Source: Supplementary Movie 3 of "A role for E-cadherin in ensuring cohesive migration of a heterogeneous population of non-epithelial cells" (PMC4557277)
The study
The authors look at the Drosophila embryonic posterior midgut, a mixed population of epithelial cells (PMECs) and mesenchymal cells (including interstitial cell precursors, ICPs) that migrates during germband retraction. They ask what the adhesion molecule E-cadherin, encoded by shotgun (shg), does in these cells.

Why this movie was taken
It shows a living embryo mutant for a strong shg allele (shgG315 in the caption, shgG317 in the text), for comparison with a wild-type movie. UAS-GMA-GFP, driven by the general posterior midgut driver 48Y-Gal4, labels cortical actin (single channel, grey; one panel). Germ cells are not marked. Two-photon imaging; each frame is a maximum projection of 3 z-slices of 1.5 µm, one every 2 min, 35 frames, beginning at the initiation of germband retraction. Embryos were mounted dorsally or laterally; which applies here is not stated. No scale bar or clock is visible in the two frames supplied.

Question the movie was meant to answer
How do posterior midgut cells behave and how are they arranged relative to one another over time in a shg mutant embryo?

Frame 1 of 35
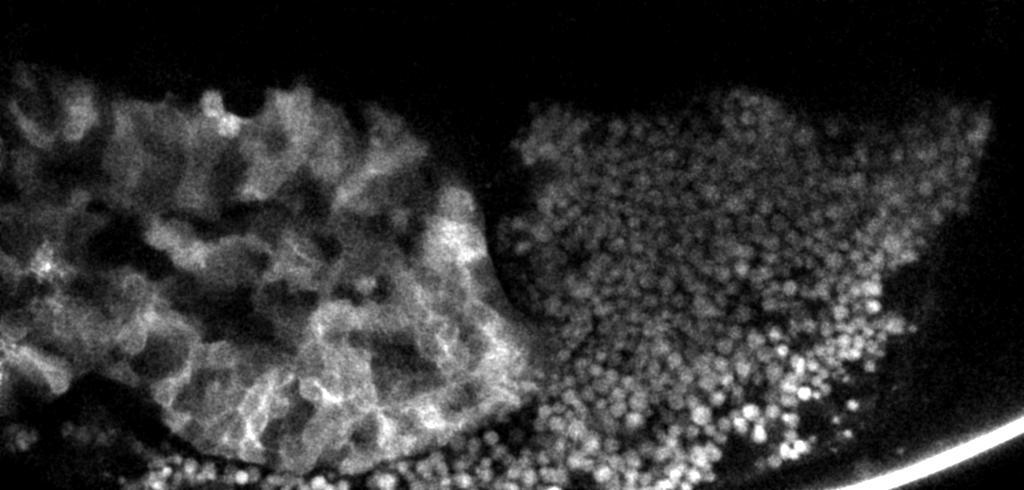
The posterior midgut cells have left their original epithelium and are poised to migrate as a group while the germband retracts. In Drosophila, the posterior midgut primordium goes through an epithelial-to-mesenchymal transition, and its main cells (PMECs) then crawl along the visceral mesoderm toward the anterior midgut before rebuilding an epithelium. In wild type the ICPs travel inside a PMEC sleeve [PMC8167899]. The cells must therefore exchange neighbours yet stay together, and this embryo tests whether that needs E-cadherin. Some maternally supplied E-cadherin probably remains this early, but if the allele is shgG317 it is likely weakened too, because that allele acts more strongly than zygotic nulls [PMC8167899].

GMA-GFP, the actin-binding part of moesin, outlines the cell cortices. The labelled cells still form one broad mass with a fairly smooth, rounded margin facing the yolk, so the population has not scattered. Cortical actin is strongest where cells crowd together near that margin, though overlapping cells in the projection could add to this. Dark spaces inside the mass could be real gaps, unlabelled germ cells or cells expressing little reporter. The wild-type movie starts with fewer, mostly small and round ones, so the irregular, branching spaces here may already reflect looser packing.

The packed spheres beside the tissue are probably autofluorescent yolk granules, not dispersed midgut cells. PMECs and ICPs cannot be told apart by this label, and one frame shows no movement.

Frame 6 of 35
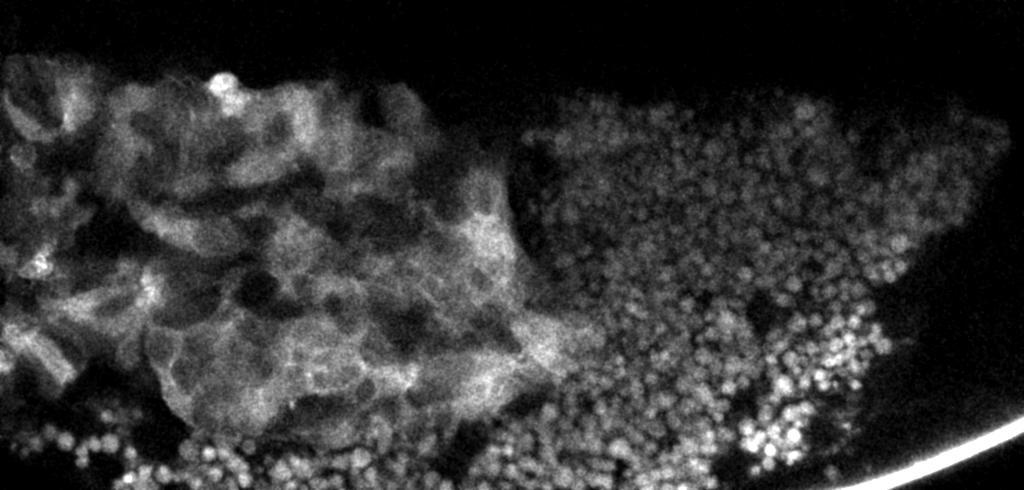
The front of the posterior midgut mass is now pushing into the yolk, so its rounded edge has become a pointed lobe. Over about 10 minutes a few cells at the corner advance farthest and spread among the granules, brightly labelled cells higher along the yolk border move about two-thirds as far, and the rear cells stay almost still. This graded movement stretches the population rather than simply carrying it along with the retracting germband. The tip cells are probably crawling, with actin-driven protrusion, though compression from behind or yolk flow could also extend the lobe, and cells entering the thin projection could mimic some of the advance.

The advancing cells stay joined to the mass, with no clear detachment, so strong loss of zygotic E-cadherin has not scattered them yet. Residual maternal E-cadherin or other adhesion molecules could hold them. A dark region just behind the tip persists while neighbouring outlines shift, suggesting local rearrangement, but it could still be unlabelled cells rather than a gap.

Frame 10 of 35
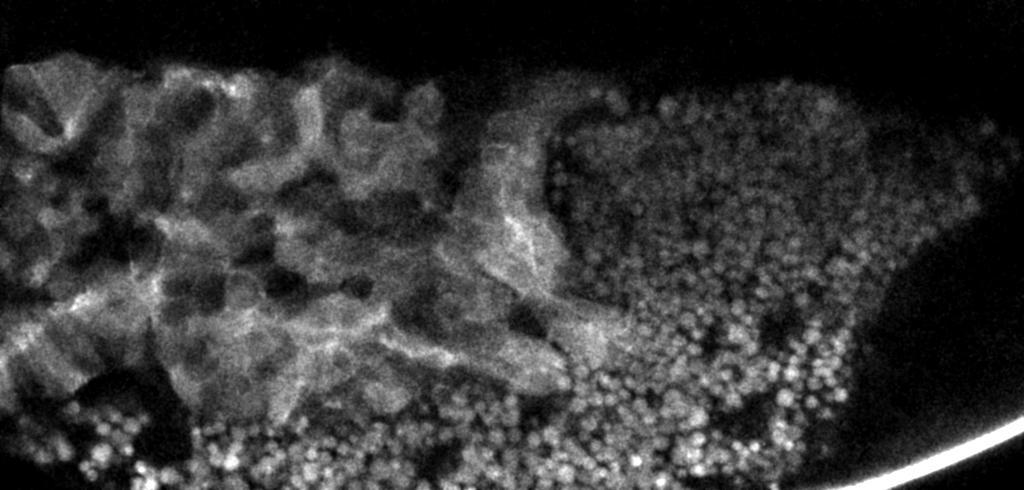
The front of the midgut population is loosening into separate cell groups that still move forward. Over about 8 minutes, the cells bordering the yolk advance and extend as a column whose upper end begins to curve over the granules. The earlier tip keeps pace with the column, although its leading edge gains less than its body, so it shortens. Below them, an elongated process, perhaps one cell or a few, gains the most ground and ends bluntly against the yolk.

The dark area behind the tip shrinks into a sharp-edged hole, and by the end a narrow cleft runs from it between the tip and the elongated process. This makes a real gap between cells more likely than before, although an unlabelled germ cell could still fill the hole. Weakened E-cadherin contacts could let cells part as they pull. In the wild-type movie the front is also curved around the yolk at this time, but it is one continuous sheet, so the clefts rather than the curve set this embryo apart.

GMA-GFP in the column sharpens from a patch into a line along its length, probably cortical actin aligning at a stretched cell contact. The cells can therefore still polarise and move, and the tip remains attached to the column.

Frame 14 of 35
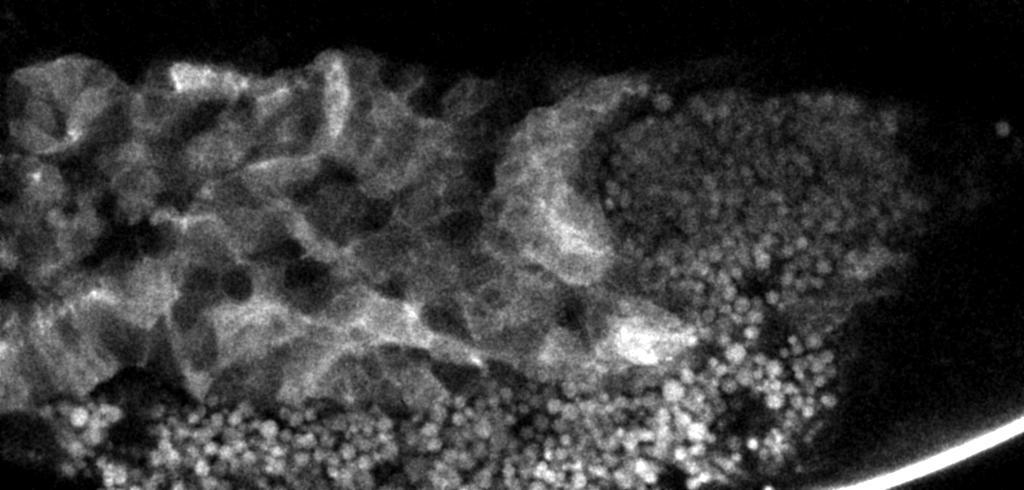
The leading midgut cells are resolving into two units that keep advancing over the yolk but are losing contact with each other. Over about 8 minutes the column becomes a crescent cupping the granules, and its lower end, previously continuous with the tip, rounds into a blunt lobe. The tip compacts and brightens with GMA-GFP, while only dim tissue links it to the crescent. This fits a weakened contact giving way and both sides rounding up, probably through cortical actomyosin tension, although the tip cell could also be moving into the imaged slices.

The cleft beside the tip lengthens briefly, then fills in, leaving a smaller dark spot, so the opening I took for a lasting gap is at least partly transient. The actin line in the column also broadens into a diffuse band, arguing against a stable stretched contact.

Farther back, the cells move forward about half as far as the crescent, and the rearmost much less, while dark spaces widen beneath a bright strand along the yolk. Cohesion is uneven, but no cell is clearly free.

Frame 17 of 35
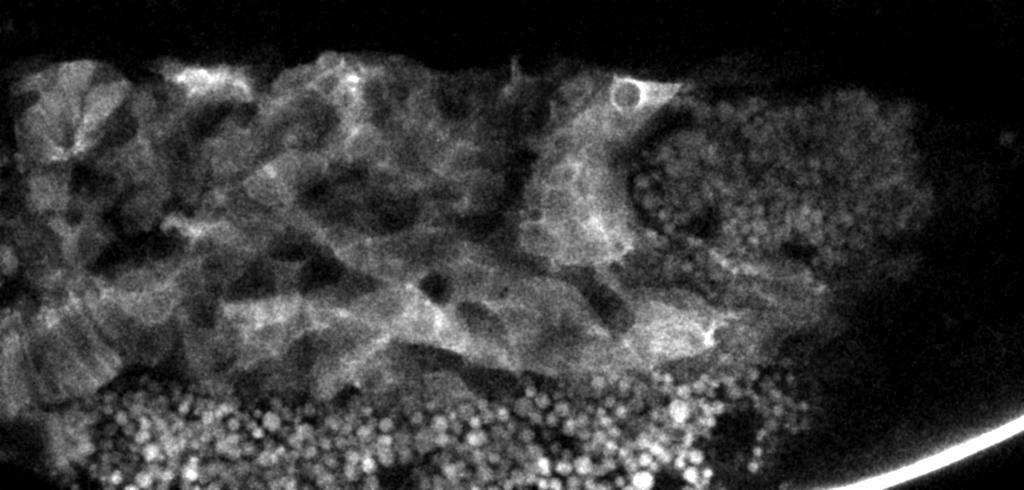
The crescent of leading cells is separating further from its neighbours while still moving over the yolk. Over about 6 minutes a dark band widens along its rear side, and its lower end draws clear of the tissue beneath, keeping only faint links to the tip. Weak E-cadherin contacts pulled by crawling cells would explain this, though labelled bridges could lie outside the imaged slices.

The dark spot between crescent and tip lengthens steadily into a slot, so my reading of this opening as transient was premature. Its sharp outline still allows an unlabelled cell squeezed there. The tip also flattens and dims rather than staying compact, with GMA-GFP concentrating at a small, ragged front. This fits renewed protrusion more than continued rounding.

At its upper end, the crescent extends a pointed, actin-rich process along the yolk. A GMA-GFP ring appears there only now, perhaps actin around an engulfed granule or vacuole. The two streams also move unequally: the tip travels only about two-thirds as far as the crescent, while bright cells farther back in the lower stream keep up with the crescent and so close on the tip. Only the rearmost cells nearly hold their positions.

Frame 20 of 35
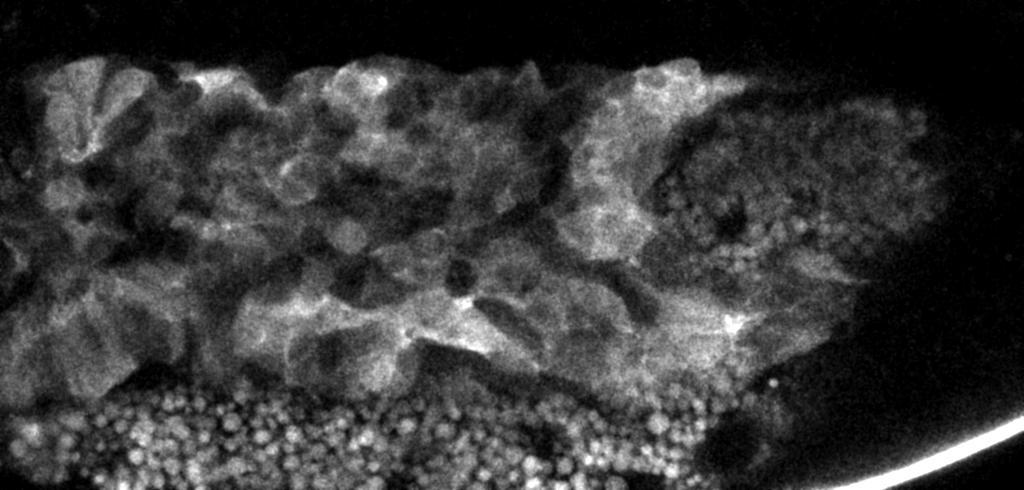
The leading cells keep migrating as two poorly connected streams. Over about 6 minutes the crescent travels about twice as far as the bright tip of the lower stream and begins to draw level with it, while cells directly behind the crescent keep pace with it across the dark band. Its upper end draws out into a thin process along the yolk surface, as expected of active crawling. A waist forms above its lower end, which rounds into a lobe. The dark band now runs beneath this lobe to the slot, so the crescent is more isolated from the lower stream, though its own cells hold together. Weak E-cadherin contacts failing between streams while surviving within them would explain this; links outside the slices remain possible.

In the lower stream, dim labelled tissue spreads ahead into a broad, pointed front. The GMA-GFP spot I called a ragged front now lies inside this tissue, so it may be a contact between cells. The crescent's ring disappears within one frame, so it was brief or left the slices.

Farther back, a wedge opens beneath the actin-rich strand, while a round dark spot travels with its neighbours and keeps its shape, perhaps an unlabelled germ cell; the wild-type mass contains similar round spots.

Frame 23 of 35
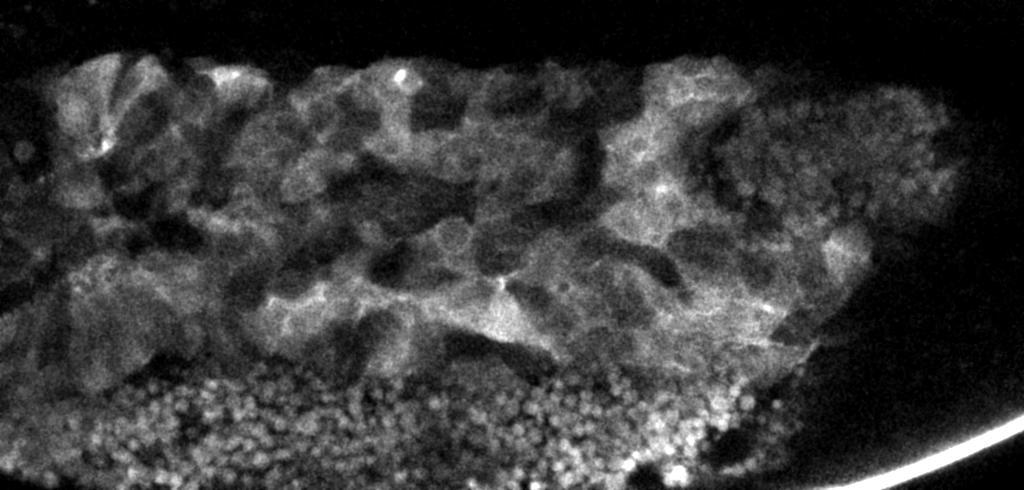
The crescent keeps advancing, but the front edge of the lower stream has almost stopped. Over about 6 minutes the crescent moves forward as one piece, and its thin upper process is replaced by a blunt end, so the protrusion retracted or left the imaged slices. Cells within the lower stream still move up behind its edge, so they are probably crowding there. The slot beneath the crescent's lobe travels forward without widening much, while dim tissue partly interrupts the dark band leading to it. My earlier picture of steadily increasing isolation was therefore too strong: weak contacts probably still form or persist there.

At the lower stream's front, a compact GMA-GFP-rich cell appears beside the yolk, and fine actin lines stretch toward a narrow point below it. This fits cells under tension, but the pull is not yet carrying the edge forward.

Farther back, a dark space broadens between cells, so loosening is no longer confined to the front. One small actin-rich contact point persists as its neighbours move, suggesting a surviving adhesion under tension. The round dark spot beside it spreads and loses contrast, weakening my germ-cell reading, unless that cell moved in depth.

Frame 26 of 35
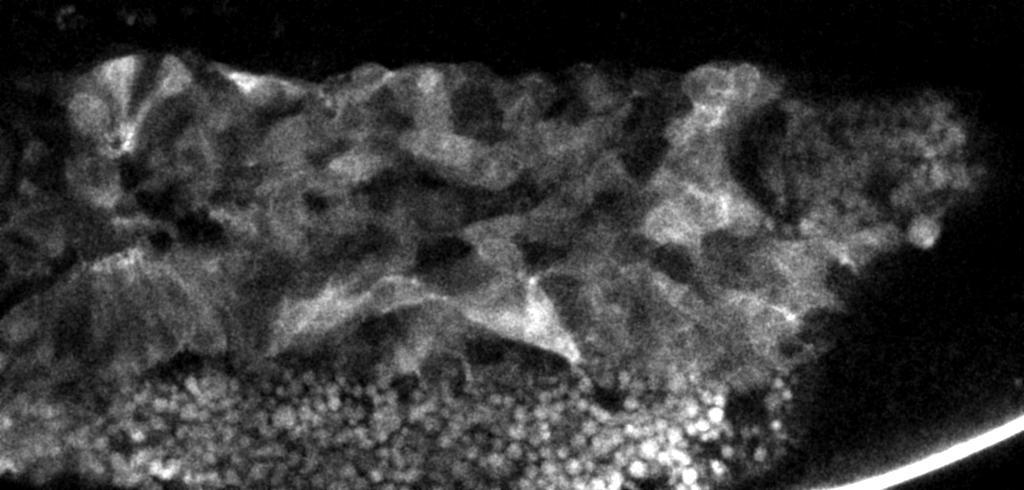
The leading streams are still migrating, and contact between them is partly restored. Over about 6 minutes the crescent advances and its upper part narrows, while the slot beneath its lobe shortens to a small dark spot as dim tissue fills in behind it. That tissue also crosses the lower part of the dark band, leaving a wedge higher up. Cells probably re-form weak contacts here, although cells moving into the slices could also close these spaces. Inside the crescent, a bright GMA-GFP spot spreads into a line, fitting a remodelling cell contact.

At the lower stream's front, the compact cell loses its rounded shape within one frame and dim tissue extends forward along the yolk, so it probably flattened or left the slices. Below it, the narrow point gives way to a ragged edge.

Farther back, an actin-rich cell sharpens into a triangle, its apex still joined at the persistent contact point and its front drawn out along the yolk. This strengthens the reading of surviving adhesion under tension.

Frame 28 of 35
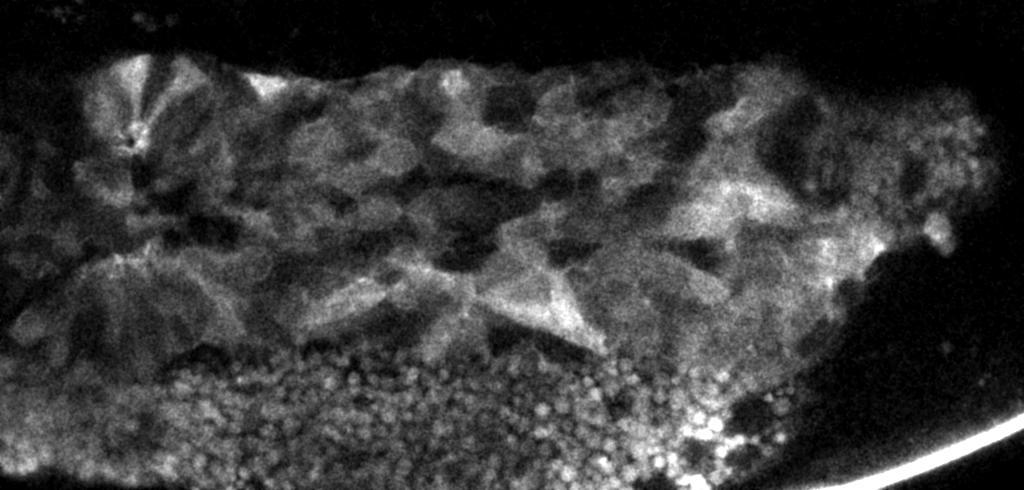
The leading streams are still advancing, but the contact between them gives way again. Within 2 minutes the small dark spot beneath the crescent's lobe stretches into an oblique slot, and by the end it is a wedge, so the closure I described earlier was temporary. Contacts here probably form but fail under pulling, as weak E-cadherin adhesion would predict, although cells leaving the slices could also reopen the space. Below the wedge, one cell, previously a faint streak, now shows a blunt, free-looking end.

The crescent's upper part narrows and dims, while its lobe broadens forward and loses its internal actin line, suggesting shape change or rearrangement within a still-cohesive group. GMA-GFP also strengthens at the lower stream's front, which advances along the yolk, probably through renewed protrusion.

Farther back, the triangular cell moves forward while its rear join to the actin-rich strand narrows to a crossing, fitting a stretched but surviving contact. Its apex spot fades, so that adhesion may be less stable than I suggested.

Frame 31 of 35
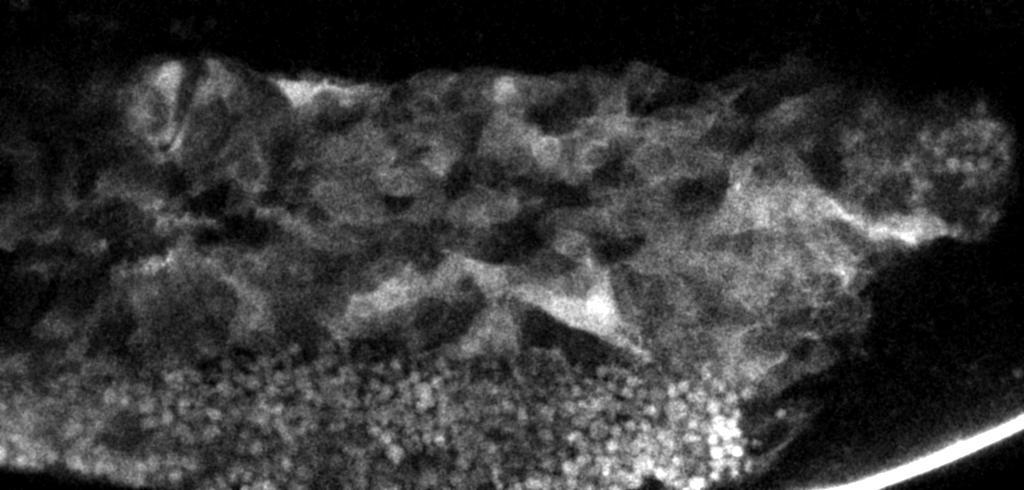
The leading streams join again and draw out a single actin-rich process, so contact between them keeps failing and re-forming. The wedge beneath the crescent's lobe shrinks within 2 minutes and is only a thin line by the end, while the blunt, free-looking cell merges into surrounding tissue. Over the same 6 minutes, a GMA-GFP strand links the lobe to the front and tapers along the yolk surface, fitting protrusion or stretching under traction; cells entering the slices could contribute. A compact bright body already sits against the yolk ahead of it, and the gap between them closes, so the far end of the process may partly be this body, a yolk sphere or a rounded cell.

Cells far behind the front shift forward by about as much as the triangular cell, so part of the advance is probably passive transport with the retracting germband, which my earlier notes underweighted in favour of crawling.

Farther back, the triangular cell stays joined at its rear as the space beneath it widens. Above it, an arched process gives way to a small round body on a narrow link, suggesting retraction or local rounding where cohesion is weak, though not full detachment.

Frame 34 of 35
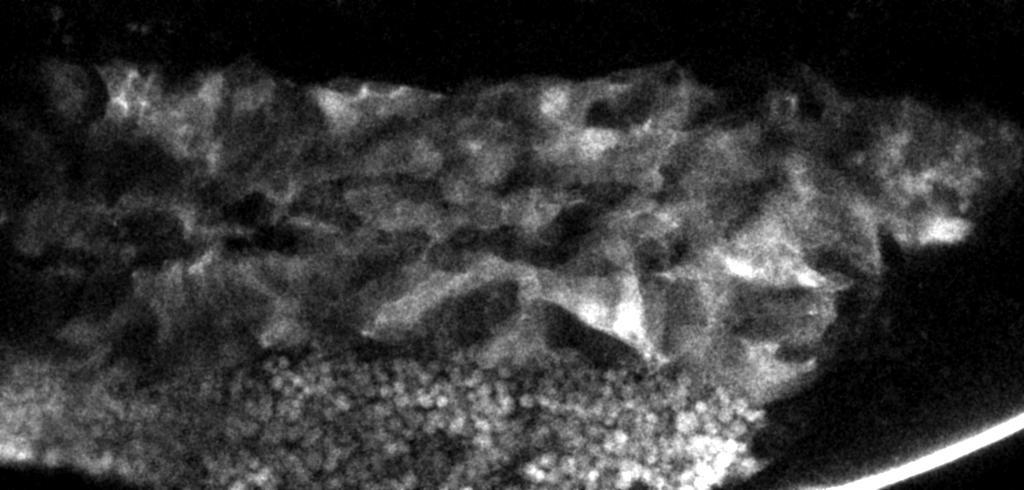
The leading streams part once more, and the lower stream's broad front splits into separate strands. Within 2 minutes the tapering process linking them becomes a blunt, bright bar. A notch deepens at its base and the base thins, while its far end, where the compact body lay, hardly advances. This fits a failing contact, with or without contraction, more than the continued protrusion I favoured earlier.

In the lower stream, a dark compartment appears behind the front and sharpens as an actin-rich strand forms above it and another lobe below. The front edge there stalls or pulls back slightly, as its dim, ragged leading tissue fades, so cells are probably rounding up or parting under tension, as weak E-cadherin adhesion would allow. An unlabelled cell could fill the compartment. A depth shift probably exaggerates the last step, since a rounded structure far behind disappears in that same frame, but the splitting began earlier.

The triangular cell moves forward, still joined at its rear, and its single bright GMA-GFP patch becomes two. The population is thus loosely connected and uneven, not scattered.

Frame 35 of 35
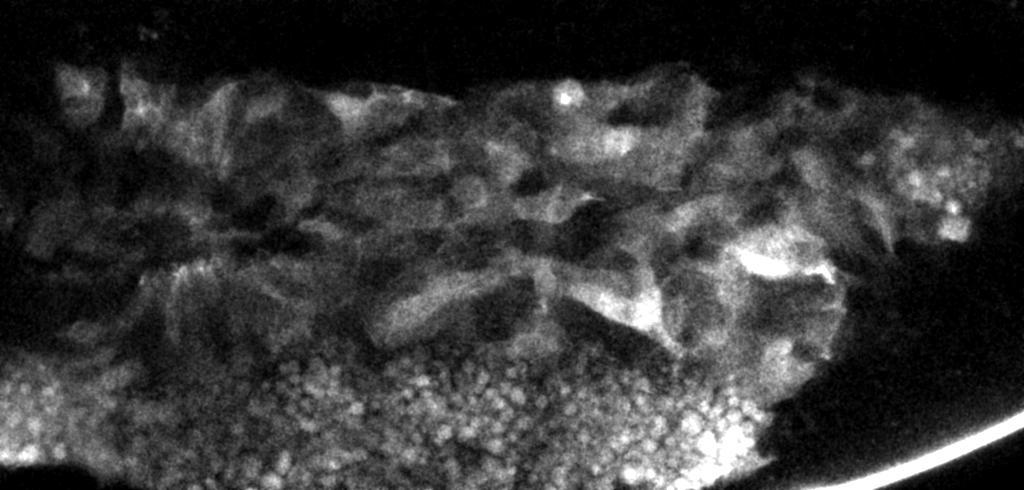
The midgut mass ends the movie still advancing as one loosely joined population. Over these last 2 minutes the triangular cell, its rear join and the lower stream's front shift forward by similar small amounts, so much of this step is probably shared transport. The triangular cell keeps its rear join, and its two GMA-GFP patches partly merge, so that split was not lasting.

At the lower front, the actin-rich strand thickens into a compact patch above the dark compartment, and the lobe below it rounds, fitting cortical contraction. A thin, curved rim now closes the compartment's leading side, favouring a cell with a dim interior, or an unlabelled one, over an open split. A focal shift could contribute, because outlines change across the tissue at once.

The blunt bar's link to the cells is lost, leaving a compact body and a smaller sphere against the yolk, so its far end was probably the body that sat there before the process reached it. Overall, cells move and remain connected, but contacts are uneven and unstable. The wild-type tissue at the same time is one continuous sheet with a smooth front, so the uneven contacts probably reflect E-cadherin loss, though this compares one embryo of each.

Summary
Posterior midgut cells leave their epithelium, exchange neighbours and migrate as a group, so they need contacts that hold but can also be remodelled. In this shg mutant, the labelled cells start as one broad, rounded mass (0 min). By 10 min a lobe pushes into the yolk while the rear stays almost still. By 26 min the front is resolving into a crescent cupping yolk granules and a lower stream, joined by dim tissue. The space between them widens, partly closes (50 min), reopens (54 min) and narrows again (about 60 min), as expected if weak contacts fail and re-form; unlabelled cells or movement in depth could mimic this. From about 38 min the lower stream's edge stalls over most of its breadth, while the crescent and cells behind keep coming, so crowding probably helps close the spaces. A triangular actin-rich cell stays joined at its rear from about 50 to 68 min. The rear speeds up late, fitting transport with the retracting germband alongside crawling. The population ends elongated, uneven and still connected.

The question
The mutant cells still migrate and stay broadly together, but their arrangement is irregular. Streams separate and rejoin, dark spaces open between cells, some contacts look stretched, and no labelled cell clearly detaches. Frames 1, 14 and 23 show the mass becoming an uneven, spread population; frames 26, 28 and 31 show closure, reopening and closure; frame 35 shows continued connection. The wild-type movie also has two arms and a front cupping the yolk, so those are normal. It differs in cohesion: its tissue stays a continuous sheet, with dark areas, many of them round spots, covering 4 to 15% of the labelled area, against about 20 to 24% here in irregular, branching spaces. This supports a role for E-cadherin in holding the population together, as reviewed elsewhere [PMC9281564]. It is one embryo of each, with different brightness and perhaps mounting. Thin projections and unlabelled germ cells leave single gaps uncertain, the label cannot separate PMECs from ICPs, and remaining maternal E-cadherin may mask stronger effects.

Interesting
First, cells at the rear look epithelial: wedge-shaped cells converge on an actin-rich focus (frames 10 to 31), and a row of tall cells carries actin at its inner ends (frames 14 to 35). These may be neighbouring hindgut cells, or midgut cells rebuilding an epithelium, since junctions form first in the trailing outer region [PMC9281564]. Confidence is moderate for the arrangement, low for identity. Crumbs, which midgut cells switch off, and hindgut-marker staining would test this.

Second, the triangular cell's rear join narrows but survives. N-cadherin, integrin or remaining E-cadherin could carry tension. Confidence is moderate for persistence, low for mechanism. Laser cutting would measure recoil; tagged adhesion proteins and double mutants would identify the link.

Third, for the first 10 min or so the mutant rear hardly moves while its front advances; in wild type the rear already moves at about half the front's speed. Weak contacts may fail to pass pull backward, or the two movies may start at slightly different stages. The later stall is less telling, because the wild-type arms also stop advancing from about 50 min, near the end of the open yolk. Confidence is moderate for the movement, low for the cause. Tracked nuclei with a visceral mesoderm marker in several embryos would separate crawling from transport.

